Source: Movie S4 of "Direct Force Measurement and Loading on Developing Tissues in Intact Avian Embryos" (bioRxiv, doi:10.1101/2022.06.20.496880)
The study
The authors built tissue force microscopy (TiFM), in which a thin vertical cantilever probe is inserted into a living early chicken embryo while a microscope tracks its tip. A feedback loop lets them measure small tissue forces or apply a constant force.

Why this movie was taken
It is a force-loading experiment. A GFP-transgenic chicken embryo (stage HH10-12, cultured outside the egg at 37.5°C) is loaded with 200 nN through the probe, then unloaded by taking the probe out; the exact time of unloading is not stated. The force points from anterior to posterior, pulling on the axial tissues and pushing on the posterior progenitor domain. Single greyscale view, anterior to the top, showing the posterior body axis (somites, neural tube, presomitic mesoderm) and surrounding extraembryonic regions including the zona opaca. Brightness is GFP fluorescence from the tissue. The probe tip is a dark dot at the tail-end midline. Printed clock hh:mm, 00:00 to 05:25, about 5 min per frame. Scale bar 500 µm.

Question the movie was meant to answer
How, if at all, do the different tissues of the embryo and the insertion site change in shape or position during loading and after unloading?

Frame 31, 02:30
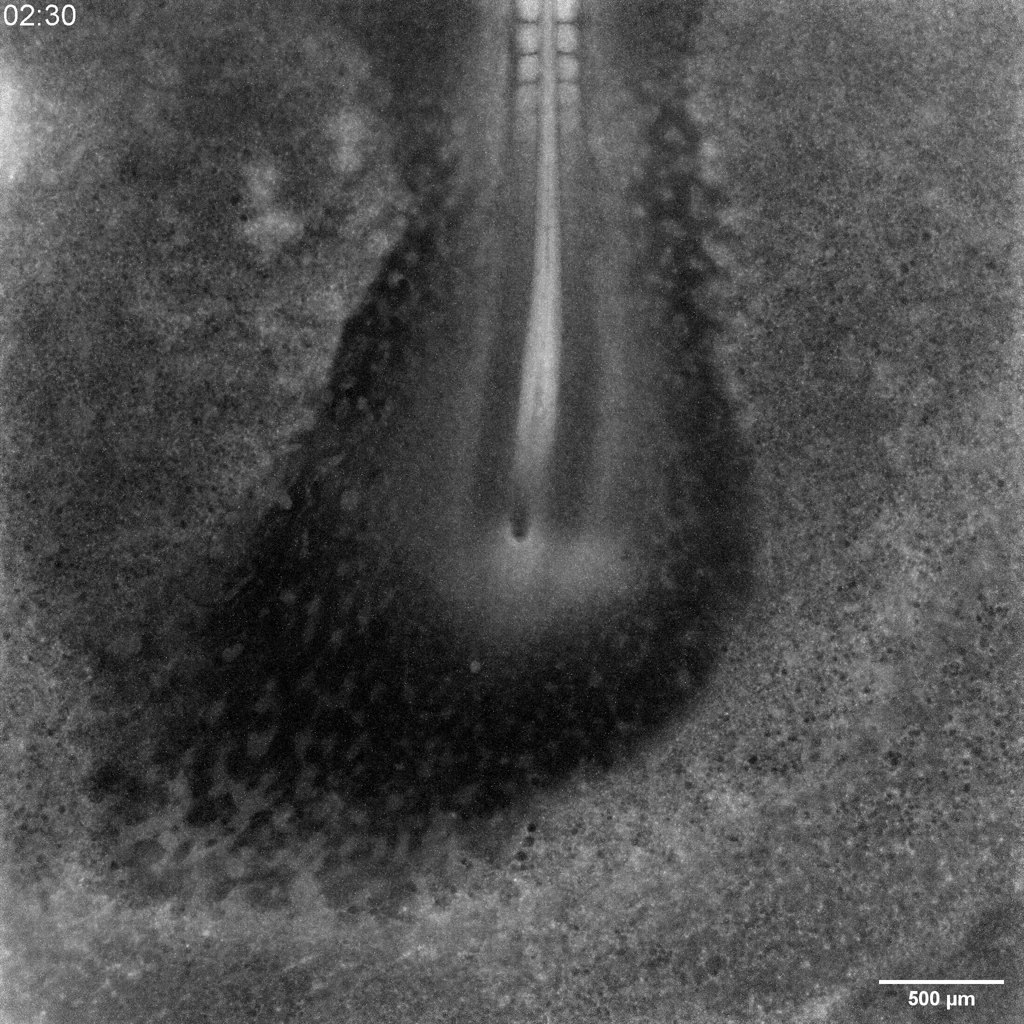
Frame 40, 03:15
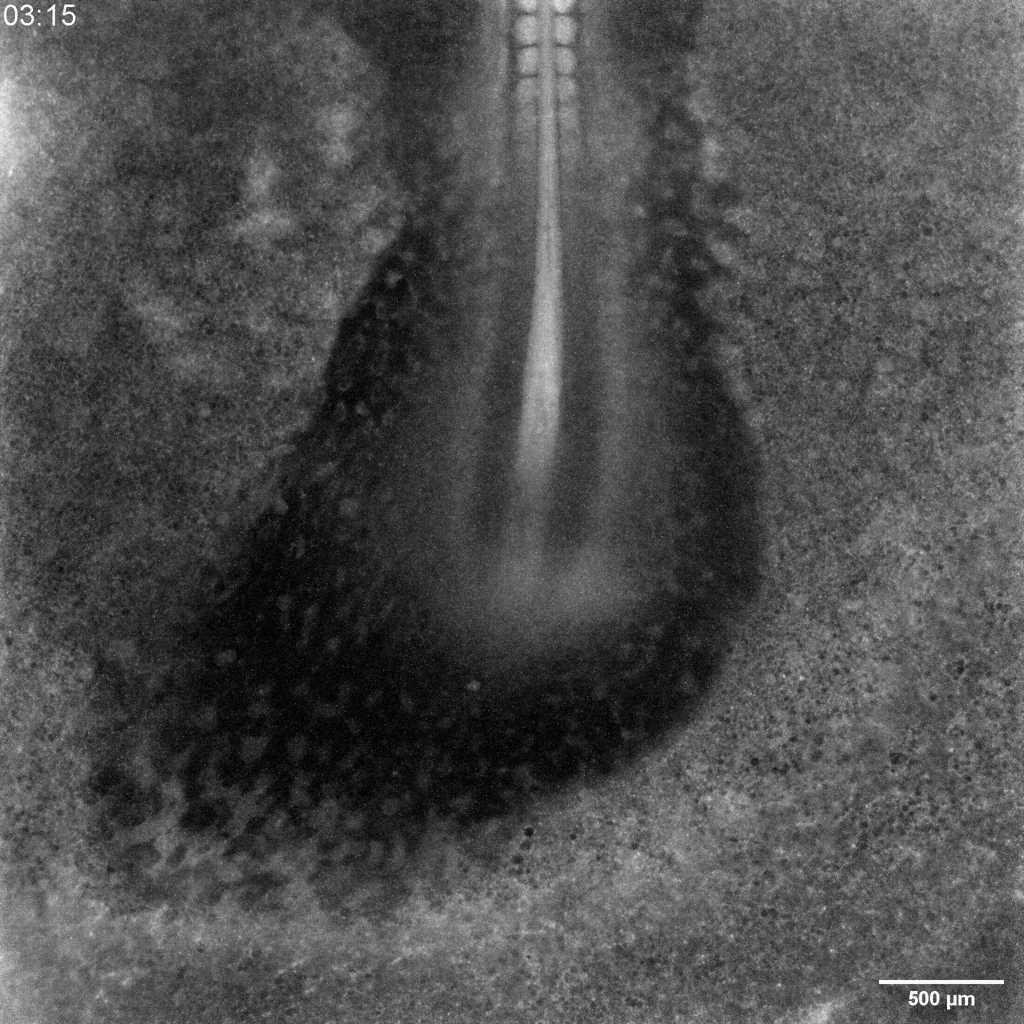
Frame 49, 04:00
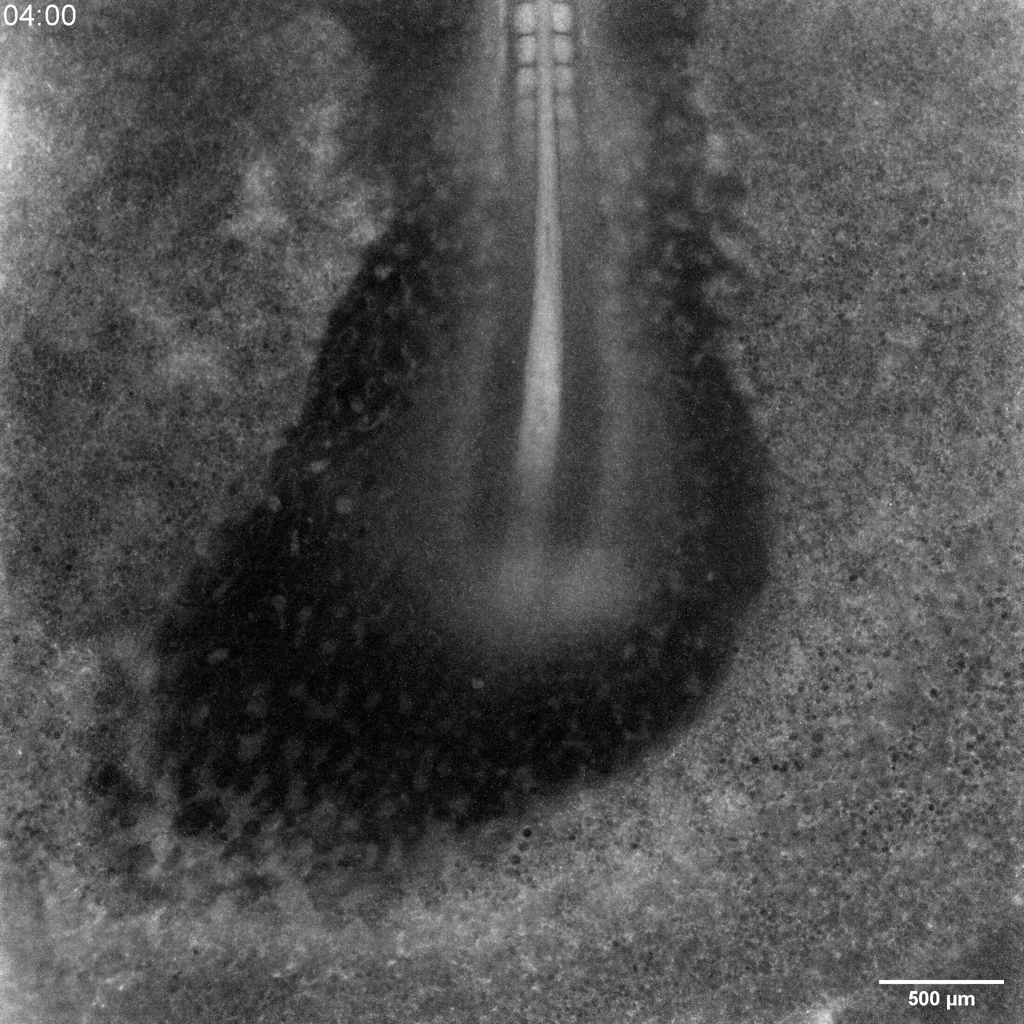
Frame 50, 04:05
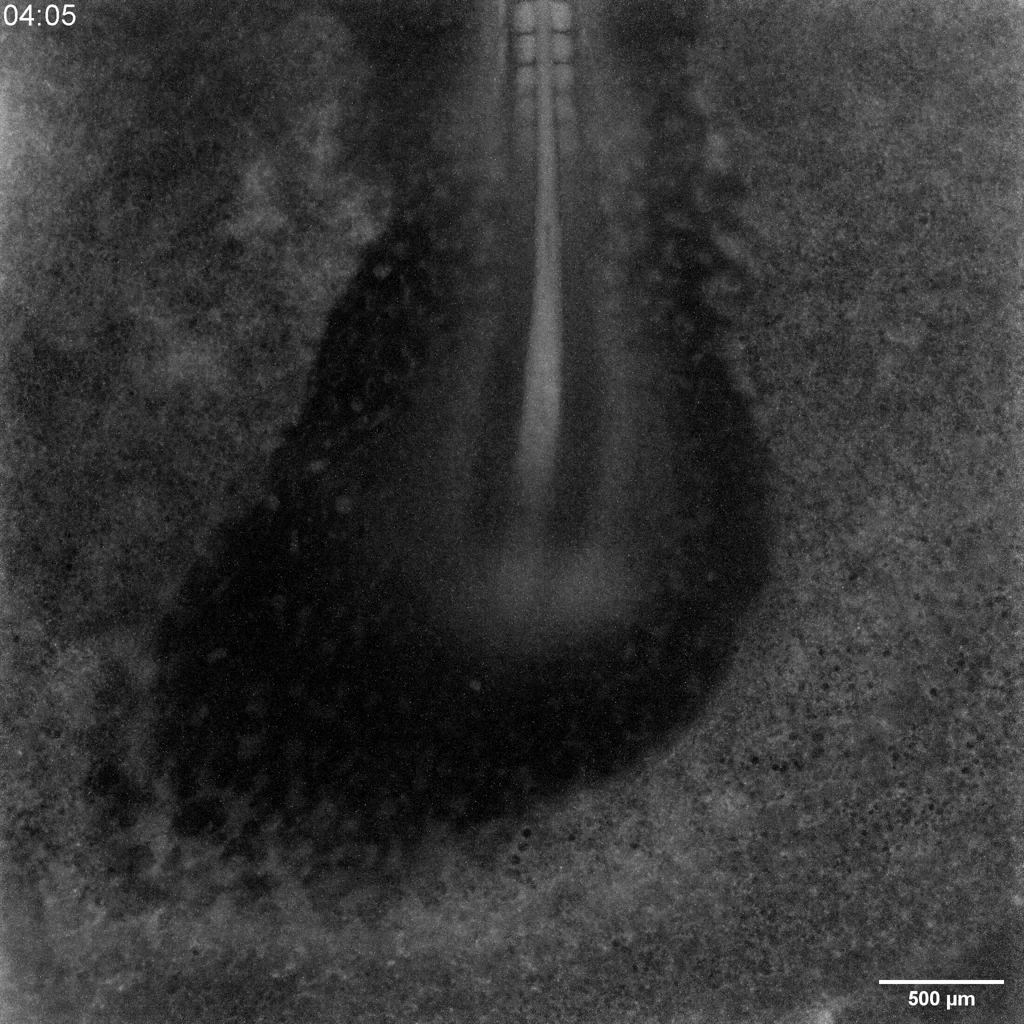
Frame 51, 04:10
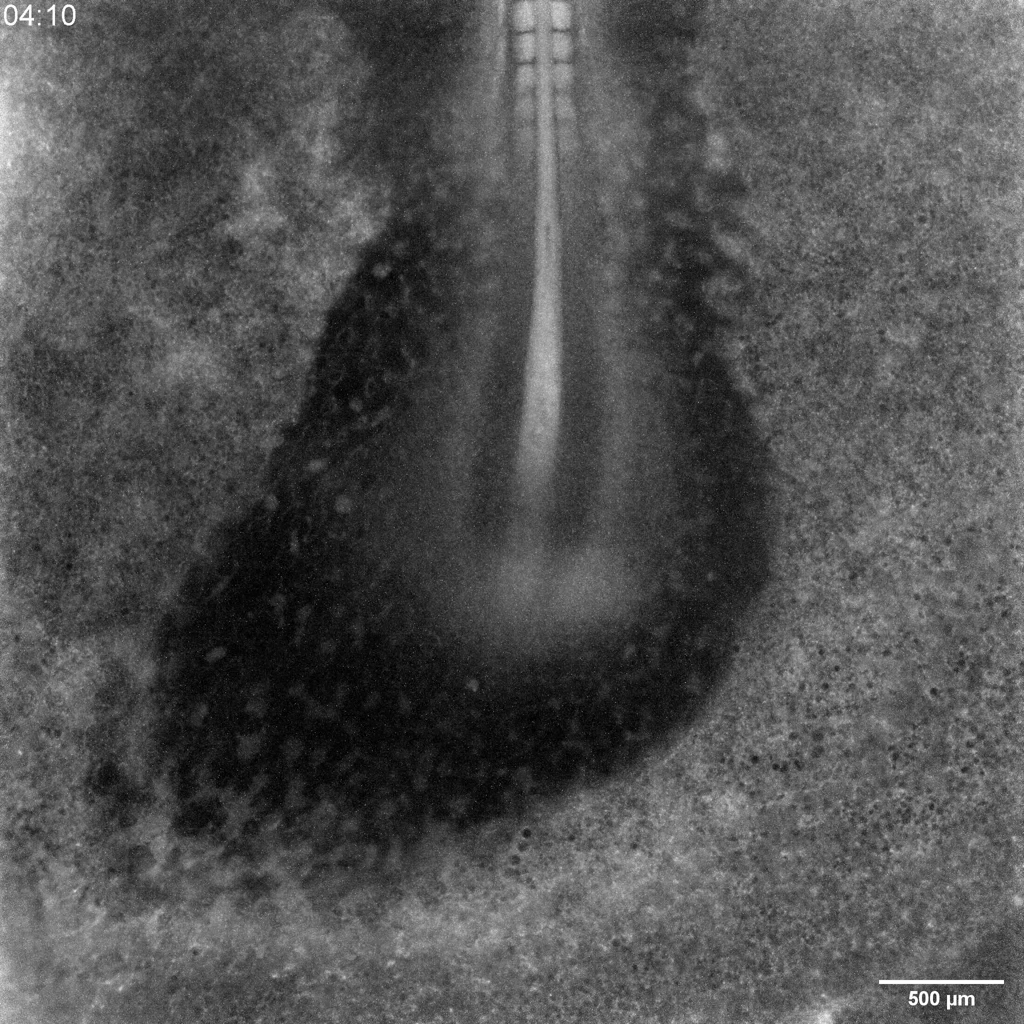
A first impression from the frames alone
The neural landmark is drawn tailward late in loading and never springs back. Seen in frames (notes): the spot stays almost still through two hours of loading, moves about 100 µm tailward between 02:20 and 02:45, and then holds to 05:25, although the slit near the probe closes within about 15 min. A tissue dragged for only some 25 min might be expected to recoil in part, as briefly pulled axes do (PMC11466625). Inference: neural cells may remodel quickly under strain, or tissue torn loose at the rear may already have released its tension. A different possibility is that the spot is not a fixed piece of tissue but the point where the folds are closing; a zippering point would travel tailward and would not recoil.

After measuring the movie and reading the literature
Pulled chick tail tissue does partly spring back
In one pulled chick embryo a bright speck between the neural folds stays where it was dragged, but the tissue around it springs back partly when the force goes, much as the same group has already published for briefly pulled embryos.

This rests on one embryo, one release and one speck. No other movie of the paper shows a release, and the depth and identity of the speck cannot be tested here.

The first reader saw a bright speck between the neural folds sit almost still for two hours of pulling, jump about 100 µm tailward, and stay there after the probe left. From this came the idea that loaded tissue never springs back. The speck's path is real; the idea is not.

The speck moves about 95 µm between 02:15 and 02:45 and then holds to 05:25. The movie carries a fixed picture pattern that could pin a tracker, but a synthetic recoil added to the speck was recovered almost fully. So the speck did not return.

The tissue beside it did. In the step from 02:45 to 02:50, 60 of 61 usable PSM and neural patches moved headward by at least 1.5 px, against 0 of 36 extra-embryonic controls and 0 of 99 patches in a quiet step. The patches overlap, so this is a map of one event and not 61 repeats. The movement grows towards the insertion site. PSM advanced 71-75 µm in the late pull and came back 26-27 µm within 20 min; slow headward drift of the axis adds to this, so about 16 µm in the first step is the clean part. The axis end had already fallen back about 100 µm between 02:40 and 02:45, with the probe still visible. The first reader's own refuting test, a rebound between 02:45 and 02:50, is met.

Why the speck differs is not settled. In the first 02:15 it moved almost nothing while PSM at its level moved 50-65 µm, and it is a small round body from frame 1. I infer a clump or debris, loosely held, at about even odds. Against this, it travelled with the neural tissue from 02:30 to 02:40, and neural windows at its own row gave mixed results after 02:50. A closure point fits poorly, since the open groove lies ahead of the speck.

The paper does not discuss recoil, yet its Fig. 3A shows the wound well headward of the earlier probe position. The same group later reported elastic recoil with lasting posterior lengthening after short pulls (PMC11466625). What is left is a longer load in one embryo and one odd speck: low interest, and a warning against reading tissue mechanics from a single mark.

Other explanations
(a) Neural cells remodel so fast that nothing recoils: came out against. Neural patches recoil in 26 of 27 windows in the release step. Partial yielding is still likely, as some strain remains. About 5% as stated.
(b) Tension lost by tearing at the rear: a graded recoil still follows release, and the authors state no tearing. A dark slit trails the probe, so local slip or cutting is possible and untested. About 10% for the speck's rest.
(c) Closure (zippering) point: against it, neighbours move with the spot from 02:30 to 02:40, the spot is a discrete body while the folds are open, and the dark groove lies in FRONT of it, whereas a tailward zipper should leave open groove behind. For it, the spot's last step (+5.9 px, 02:40-02:45) came when neural and PSM tissue near its row moved about 1 px or less. About 15% for the speck.
(d) Speck held by stable local neural tissue that truly yielded, with only the flanks recoiling: the mixed 34-36 result at its row (6/15 back) leaves this open. About 20% for the speck.
(e) Fixed pattern pinning the tracker: the pattern is real, but injected shifts are recovered. Under 5%.
(f) Stage or field drift: 0/36 control patches move 1.5 px in the key step. Rejected for the fast recoil; it adds to the slow later drift.

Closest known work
PMC11466625 (opened, passages read), same group, HH10-12: axes pulled and held 1-2 min show elastic recoil of the bulk with about 200 µm of stable lengthening at the posterior end; posterior extra-embryonic tissue is more plastic with less recoil; compressed axes likewise. Same: partial recoil with lasting posterior strain; here too a posterior extra-embryonic patch did not recoil (y700 x480, +4.2 px from frame 34 to 38). Differs: hours of 200 nN load before release. It also notes that a narrow probe pulls PSM along with the axis, as here. Left as new: only the longer load, in one embryo, and one unexplained speck.
PMC10259510 (opened, passages read): journal version of the source; same statements, no recoil passage found.
PMC13680966 (opened, passages read): chick spinal folds close by buttoning, with zippering in the posterior neuropore. Relevant to the closure-point rival; the passages read involve no loading.
PMC10241863 (listing only): vitelline membrane tension affects posterior convergence and closure; not the same test.

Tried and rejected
Raw kymographs mislead because static lines run the length of the movie; I measured the pattern and repeated tracking with temporal-median and pre-period subtraction. Matching over long gaps (34 to 44, 36 to 50) gave jumps with low correlation and was dropped for step-by-step tracking. Spot centring after one mid-scale subtraction jumped between 419 and 430; finer subtraction and the injection test resolved it. Fold flanks and neural windows at the spot's own row gave inconsistent shifts after frame 35. In frames 34-36 only 10 of 18 right PSM patches kept a usable match. One of 36 controls moved back 1.5 px or more in that longer step on each side (2 in all). The dark-minimum probe reading is invalid at frame 1 and after frame 34.

